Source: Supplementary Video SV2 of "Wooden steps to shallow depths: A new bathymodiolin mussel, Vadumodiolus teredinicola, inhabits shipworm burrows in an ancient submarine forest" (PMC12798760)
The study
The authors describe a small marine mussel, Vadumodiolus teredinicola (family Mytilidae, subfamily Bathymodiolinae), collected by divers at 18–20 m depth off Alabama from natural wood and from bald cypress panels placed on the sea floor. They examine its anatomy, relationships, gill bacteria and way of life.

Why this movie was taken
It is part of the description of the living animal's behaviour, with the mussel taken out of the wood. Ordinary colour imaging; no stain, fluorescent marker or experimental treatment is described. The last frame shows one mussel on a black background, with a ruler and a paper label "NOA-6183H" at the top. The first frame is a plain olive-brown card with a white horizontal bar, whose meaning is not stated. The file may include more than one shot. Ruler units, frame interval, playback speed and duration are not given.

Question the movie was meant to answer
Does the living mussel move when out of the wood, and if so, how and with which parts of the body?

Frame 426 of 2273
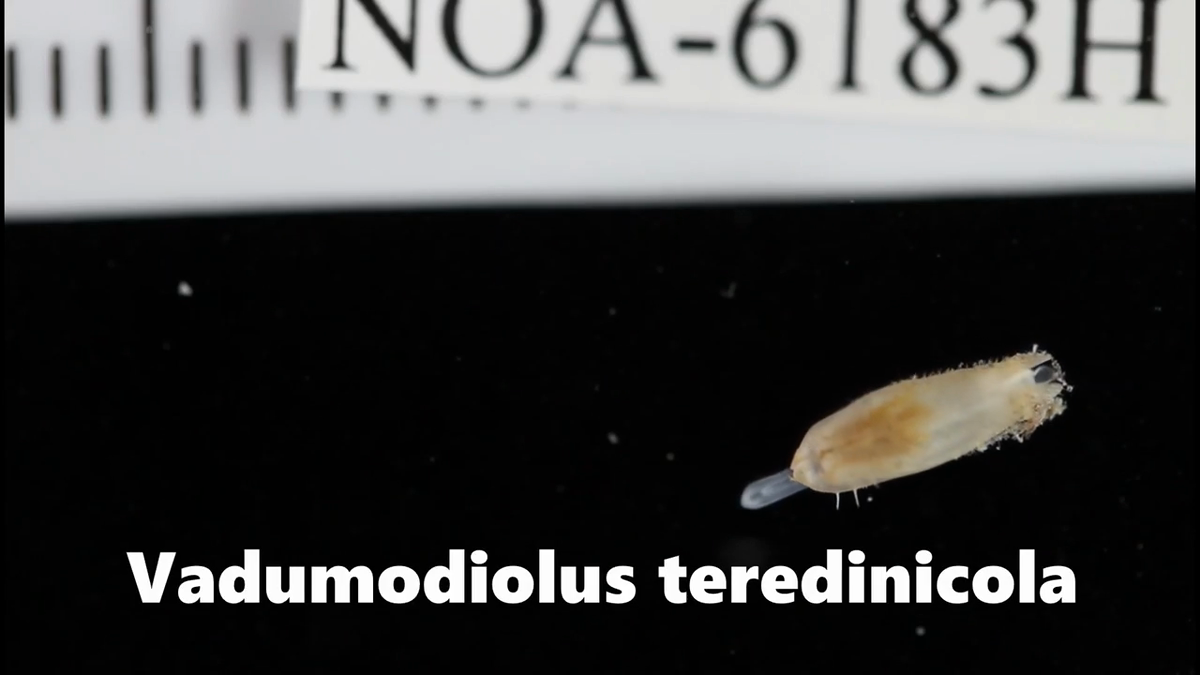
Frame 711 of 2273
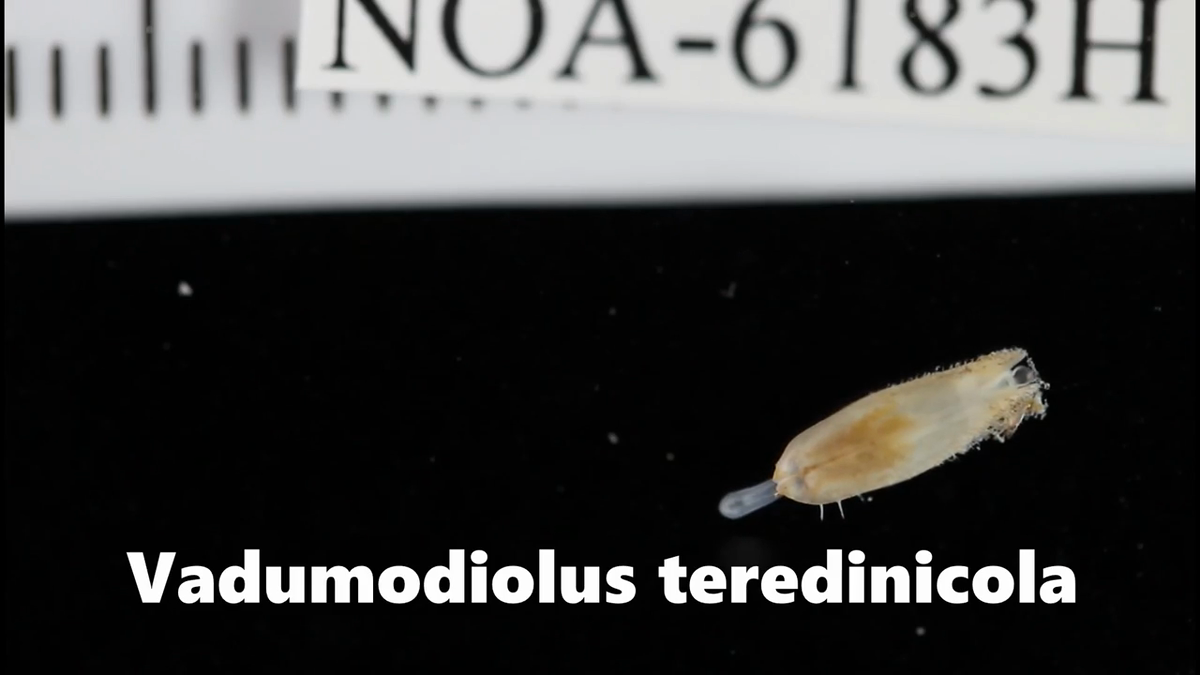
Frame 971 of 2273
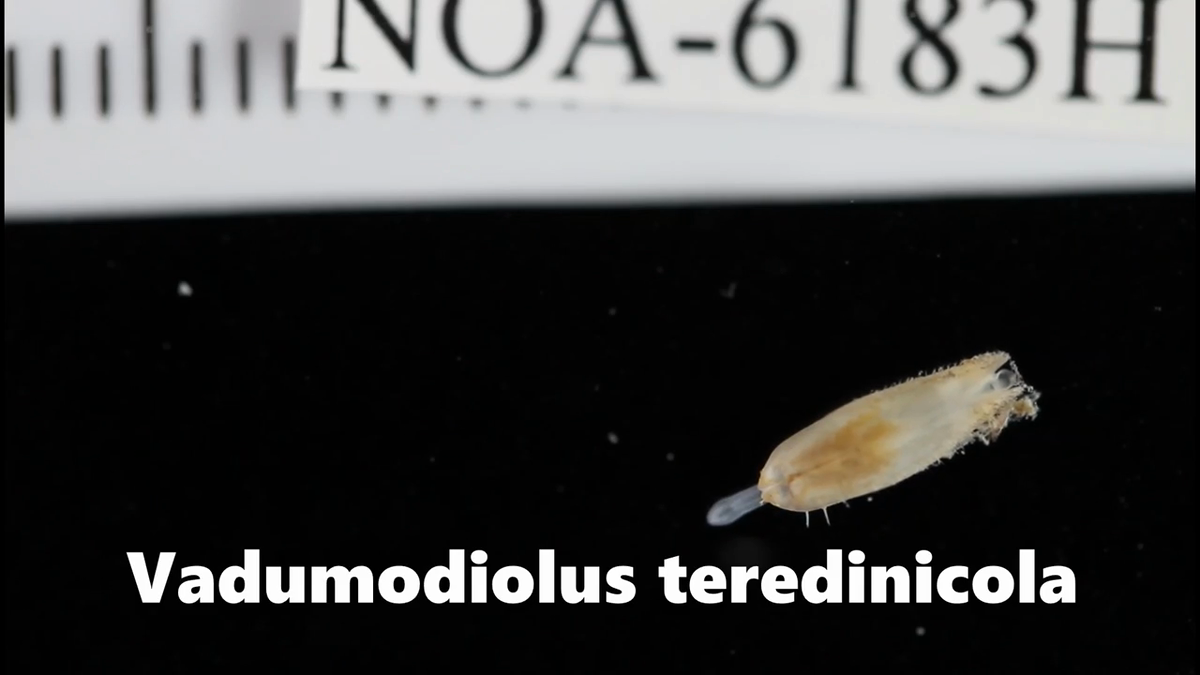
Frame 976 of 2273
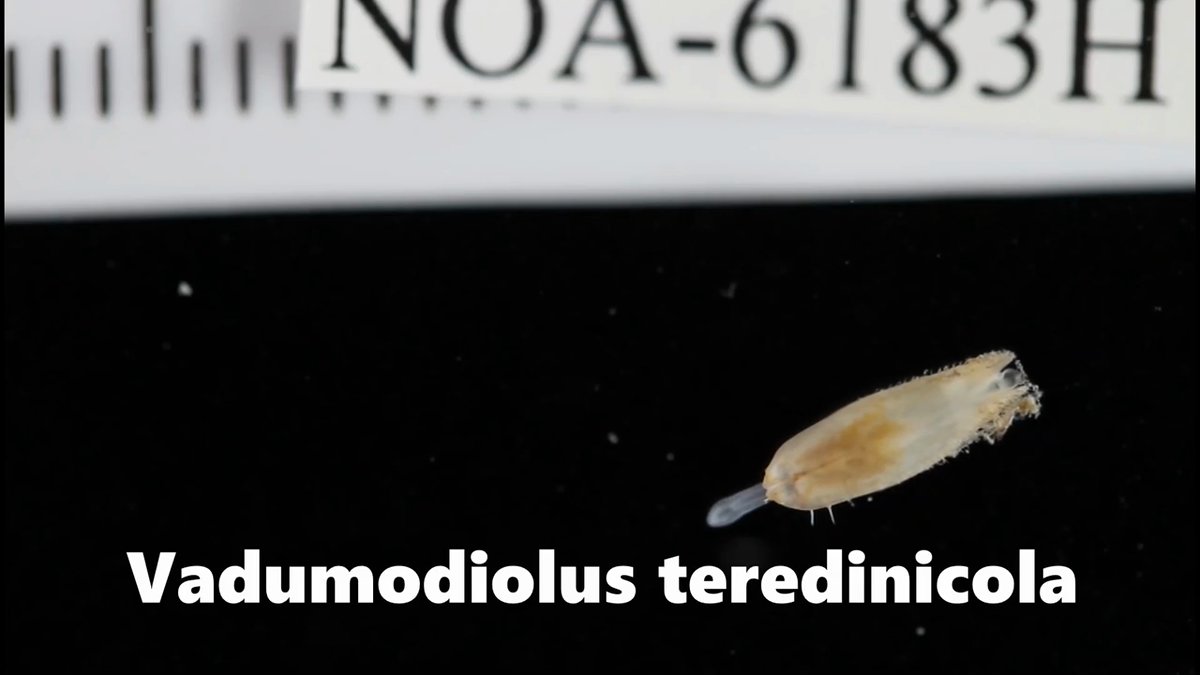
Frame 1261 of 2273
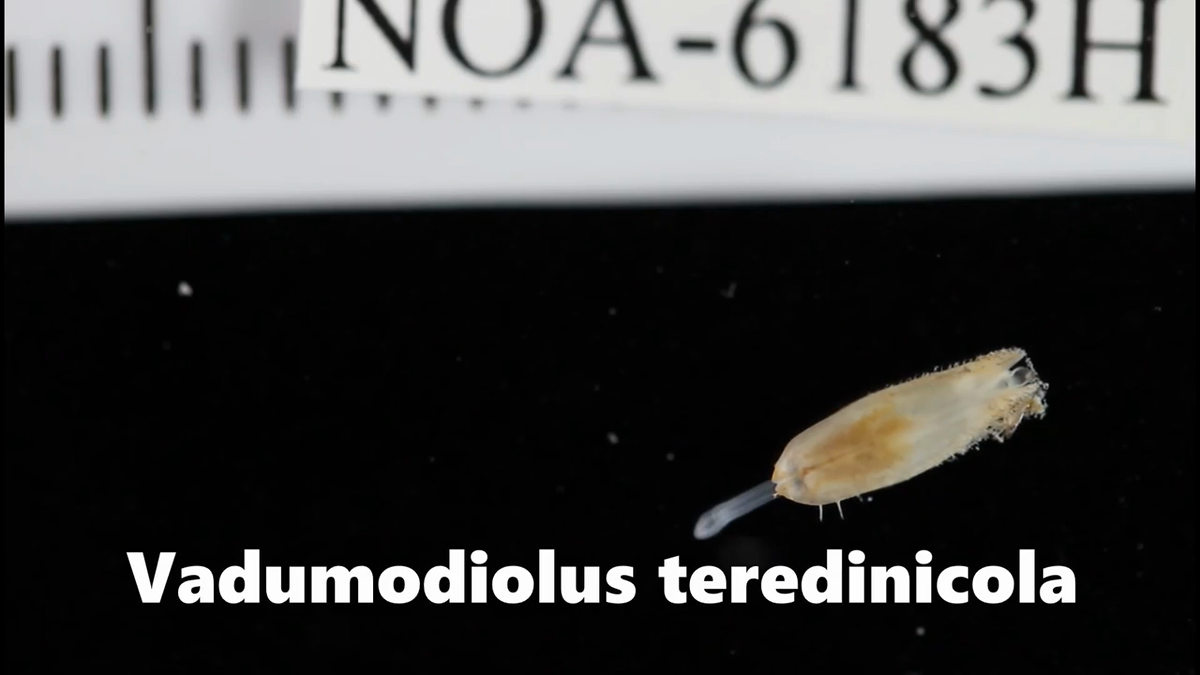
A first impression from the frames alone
The two early backslides return the shell to nearly the same place, as if to the rest point of an elastic tether that later yields. Seen: after the pulls around 457-521 and around 843, the shell slides back and settles at nearly the same position (about 711-779 and again about 1230-1294). The second slide begins only after a hold and comes in bouts. The posterior clump is drawn out by the pulls and settles back with the slips. After the pull at 1371-1446 a wispy strand shows and the shell does not return. In 1616-1681 the strand lets go and slip is then minor. Inference: a shared return point suggests a posterior attachment with a set rest length, lengthening the foot passively once the retractors relax. Yielding and then parting of that attachment would also explain why the clump was stretched without slip at 1371-1446. A foot actively pushing the shell back does not by itself predict a shared return point.

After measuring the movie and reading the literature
Sticky trailing strand seems to tug mussel back
In one movie of one mussel, two forward pulls were undone by slides back to almost the same place while a stretchy strand held its rear end, and after that strand gave way the foot reached forward three more times with little or no backward slide.

The cause cannot be tested directly here: nobody cut the strand, and there is one animal in one movie.

What is seen is clear. The mussel crawls by reaching forward with its foot, sticking the tip down and shortening. Tracking against a steady background shows that its first two pulls were largely undone: the shell slid back 23.7 and 24.1 px, about 8% of its length each time, to end points 0.8 px apart. The second slide came in bouts, with a complete stop at frames 937-969.

A faint beaded strand trails from debris at the posterior end and is visible from the first frames. In 2 of 2 slides its near bead moved with the shell (r=0.97 and 0.94), and the debris clump stretched in pulls and relaxed in slides (r=-0.93). After pull 3 a wisp was drawn from the clump while both beads moved 2.5-4 px away from a shell that hardly moved, as a loaded strand would when its attachment yields. The clump snapped back when the strand separated at frames 1645-1649.

Large slides accompanied 2 of 2 foot extensions before yielding and 0 of 3 after. In the two later extensions best matched to these, the foot tip advanced more, not less, yet the shell moved -6.6 and +1.9 px. A foot that always pushes its shell backward should have done so there too. I infer that the strand supplied most of the backward motion.

Several measurements limit this. The clump stayed at least as displaced in frames 1565-1597 as before the slides, without a slide; about half or more of that displacement remained after parting, so it is partly permanent and is not a gauge of tension. The last 8-10 px of each slide happened with the clump edge at baseline, although the clump centre and beads were still relaxing. Some pushing by the foot may contribute.

The stronger claim of a set rest length is not established. The strand had lengthened between the two returns, and the second return settled about 6 px short before creeping to the shared point. With two slides, the match may be partly chance.

The paper describes crawling only, and says byssal threads were not observed; the figures opened show no strand. The nearest paper opened, on a pearl oyster dragging itself on a secreted thread, already shows a bivalve pulling against a thread. What remains new is small: one animal losing steps to a rear strand of unknown origin, probably mucus and debris. The useful message is caution in reading gait from the early part of SV2.

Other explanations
1. The foot actively pushes the shell back: about 15% as main cause, about 40% as contributor to the slow final creep. For: foot lengthened 52 and 57 px during the slides, and part of each slide happened with little clump stretch. Against: 38 px of lengthening in each of two later extensions gave -6.6 and +1.9 px of shell motion; during the hold 937-969 the foot lengthened about 5 px with the shell still. A change in foot effort between early and late extensions cannot be excluded.
2. Body or shell recoil, or a dent in the substrate: about 4%. Against: pull 3 ended at the same place without a return.
3. Changed friction: about 3%. Body angle stays within about 1-2 degrees from 450 to 1600; the ground is the same for pull 3, but different after 1600.
4. Camera or editing artefact: under 1%.
5. The near-identical end point is largely chance (n=2): about 50%, compatible with the tether explanation.
Nature of the strand, untested: mucus or mucus-bound debris about 65%, byssal thread about 20%, other fibre about 15%.

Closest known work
Nearest opened: PMC6493730 (passages read), a pearl oyster that secretes a byssal thread, contracts its foot muscle to drag itself along, then discards the thread. Same: muscle pulling against a thread, thread left behind. Differs: there the thread is the means of moving; here a rear strand opposes it. Left as new: only a measured case of lost ground and yielding in this species.
PMC12798760 (source, opened): same movie and foot crawling; no tether or backslide; no byssal threads observed.
PMC11598145 (opened, passages): juvenile mussel attachment and movement distance; no recoil in the passages seen.
PMC3722101 (opened by word search): no match for byssus, foot or crawling.
PMC6352656 (abstract only): mussels tug on their threads; about adhesive curing.
Eight searches gave no crawling mussel recoiling on a trailing strand; older malacology is mostly outside this collection.

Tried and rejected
First foot-tip tracker locked onto overlay text in frames 457-600 and about 821-905; replaced. Frame-by-frame bead tracking switched from near to far bead around 1357-1373, so it is used only up to 1325; later bead positions come from the averaged profiles. The larger recoil figure of the first draft is withdrawn because bead identity is unsure after 1445. Exponential rest points do not settle the shared-point claim: slide 1 gives +2.6; slide 2 gives -3.4 to frame 1200 but +2.5 with a poor fit over the whole slide. Slip speed against stretch, r=0.49-0.85 in the two slides and -0.41 and -0.18 in 1385-1597: in the slides both decay together, so this is not causal evidence, and in the later interval it goes against stretch alone driving slip. Clump edge after 1385 follows the wisp and is not used as tension. Camera drift rejected. Ruler units and frame rate unknown, so no mm or seconds.

